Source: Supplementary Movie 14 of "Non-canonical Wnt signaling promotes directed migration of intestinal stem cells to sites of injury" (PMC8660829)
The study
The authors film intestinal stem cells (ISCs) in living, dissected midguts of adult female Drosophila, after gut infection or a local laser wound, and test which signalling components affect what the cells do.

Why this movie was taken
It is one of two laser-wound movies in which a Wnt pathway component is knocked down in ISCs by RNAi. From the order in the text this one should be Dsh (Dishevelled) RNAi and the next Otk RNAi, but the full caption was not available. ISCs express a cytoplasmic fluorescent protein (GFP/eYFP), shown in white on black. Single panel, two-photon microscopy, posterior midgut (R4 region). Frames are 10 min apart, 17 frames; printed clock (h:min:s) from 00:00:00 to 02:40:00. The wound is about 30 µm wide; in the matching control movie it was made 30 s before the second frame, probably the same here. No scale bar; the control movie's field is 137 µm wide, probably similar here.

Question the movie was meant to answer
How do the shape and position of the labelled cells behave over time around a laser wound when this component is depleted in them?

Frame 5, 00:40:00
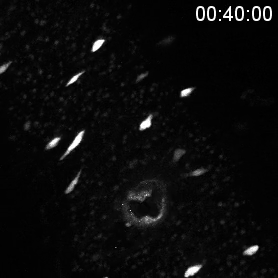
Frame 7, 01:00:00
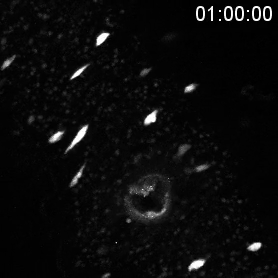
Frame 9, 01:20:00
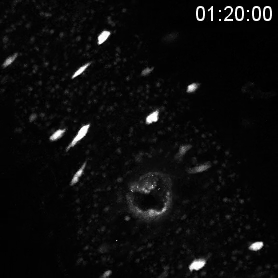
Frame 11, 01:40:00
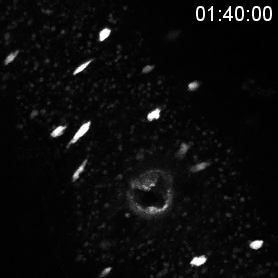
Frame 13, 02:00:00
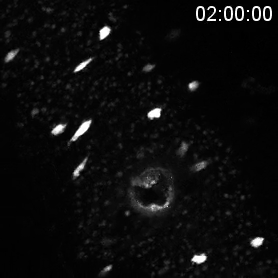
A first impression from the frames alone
The only cells that approach the wound are the two dimmest of its nearby labelled neighbours. The frames show two dim cells with faint wound-facing tapers. Both bodies shift about 2 µm toward the wound against surrounding granules, if the field matches the control, while bright cells keep their places. The notes treat dimness mainly as a focus problem. Inference: if reporter and RNAi share one driver, dim cells may carry weaker knockdown, so they would be partial escapers that still move. They could instead be enteroblasts or deeper cells. If dimness tracks residual Wnt component, one gut would contain an internal dose series, and response and fluorescence should be inversely related.

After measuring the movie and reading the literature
Two dim cells creep toward a gut wound
In one fly gut whose stem cells had a migration gene (Dsh) knocked down, 2 of the 9 well-resolved labelled cells within about 60 micrometres of a laser wound crept 2-3 micrometres toward it, and because these two are both the dimmest and the nearest, the movie cannot tell which property matters.

What cannot be tested comes first: this gut has no stain for Dsh, no cell-type marker and no depth information, and no second Dsh RNAi wound movie was available. Cause is therefore open.

What is seen: of 9 well-resolved labelled cells within 60 µm of the wound, 2 approach it. Against tissue granules, A moves 1.9 µm from frame 7 to 13 and 3.0 µm by frame 17; B moves 2.0 and 2.4 µm. The other 7 stay within about 0.6 µm to frame 13; by frame 17 one, R1, reaches 1.0 µm while fading. Granules next to A and B and the wound ring hardly move to frame 13. B has a wound-facing process by frame 4, and its rear later advances about 3 µm while its faint tip stays. The match to protrusion-then-translocation is partial: A's rear moves only about 0.7 µm in the named window, B's brighter front retreats after frame 12, and late outer granules also move 0.5-1 µm inward.

Both movers are the dimmest of the 9, and were dim before the wound with bright-cell edge sharpness, though depth is not excluded. They are equally the nearest, so the count cannot favour dimness. Other evidence narrows the claim: a third dim cell, cropped at the lower edge about 40 µm away, seems static early on; dim cells at 64-70 µm are static; and a still fainter object opposite shifts inward by 1.8-3.5 µm. Brightness does not predict approach in 3 of 3 other measured movies, including the Otk RNAi wound, where the nearest, dimmer cell goes away. In the control wound movie two faint objects near the wound, possibly debris, did move inward, so dim cells leading there is not excluded.

The source paper's Fig. 2B already plots a minority of Dsh RNAi cells forming protrusions, and shows what appears to be this gut without arrows on A or B. Supplementary Fig. 4C shows that accumulation at the wound is lost by 4.5 h. Body movement of A and B, and any relation to brightness, are not reported in what I examined.

I commit to residual responders whose position matters (about 0.4), with another cell class or a layer/shape effect at about 0.2 each and weak-knockdown escapers at 0.15. This covers two cells in one gut. The deciding test is Dsh stain, Su(H) reporter, depth-corrected brightness and distance, across many guts.

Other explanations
1. Weaker driver, hence weaker Dsh knockdown, in dim cells (first reader's idea); about 0.15. For: reporter and RNAi share esg-Gal4; A and B were dim before the wound; both movers are the two dimmest of 9. Against: they are also the two nearest of 9, so the same count supports proximity equally; the cropped third dim cell at about 40 µm seems static; no brightness link in 3 other movies; brightness varies widely in the no-wound movie, which has no RNAi. Across all 17 objects rho = -0.52, p = 0.035 at frame 13 and -0.46, p = 0.064 at frame 17, but this includes the faint object, a clock-edge object and possible tissue features. Required tests not possible here: Dsh stain, depth-corrected brightness, more guts.
2. Another cell class, for example young enteroblasts in which SuH-Gal80 shuts the driver off; about 0.2. For: the genotype could leave fading reporter. Against: the paper reports enteroblasts static after infection (calls 9451-offset passage in 23, and 20). Untested: no marker.
3. Deeper layer sliding, gut tilt or shape rounding read as approach; about 0.2. For: faint object opposite also goes inward, late outer granules move 0.5-1 µm, R1 fades, B's front retracts late. Against: near granules and ring hardly move by frame 13, and B's rear advances while its faint tip stays.
4. Whole-field drift or scaling; under 0.05.

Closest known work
Nearest opened: PMC8660829 (the source, passages and figures). Same: tissue, wound, protrusion then translocation in controls, and a minority of Dsh RNAi cells still responding. Left as new: the measured 2-3 µm shift of 2 of 9 cells in this one Dsh RNAi gut, and that they are both dimmest and nearest. PMC8546075 (opened by search terms only): enteroblast tracing in vivo, no cell-migration passage returned. Seen as search openings only, not opened: PMC9578704 (long-term midgut explants), PMC9545526 (enteroblast integration), PMC13578246 (ISC damage sensing by Draper). The search on reporter-linked RNAi variability gave no gut case. That RNAi can be incomplete and Gal4 output varies is general knowledge, not from an opened paper.

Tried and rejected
Whole-frame drift: removed, movement remains. Local contraction: near granules and ring nearly static to frame 13, less clean at frame 17. Gross defocus: edge slope like bright cells, but without a defocused positive control. Wound-caused dimming: cells dim before the wound. Brightness rule in control, Otk RNAi and no-wound movies: no correlation with approach; in the control wound movie brighter objects move more in any direction (rho +0.60, p 0.004). There a faint object at 20 µm (peak 42) moved 5.2 µm toward the wound and another at 32 µm (peak 41) 1.2 µm; they may be wound debris, so I withdraw the statement that dim cells do not lead in the control. Bright control cells did show shifts up to 4.9 µm toward the wound, so the measure can detect movement. Control-wound registration is poorer (residual 0.9-2.2 px). LGK974: unreliable registration, not used. Display saturation prevents grading bright cells. Checks failed and were rerun in a check.

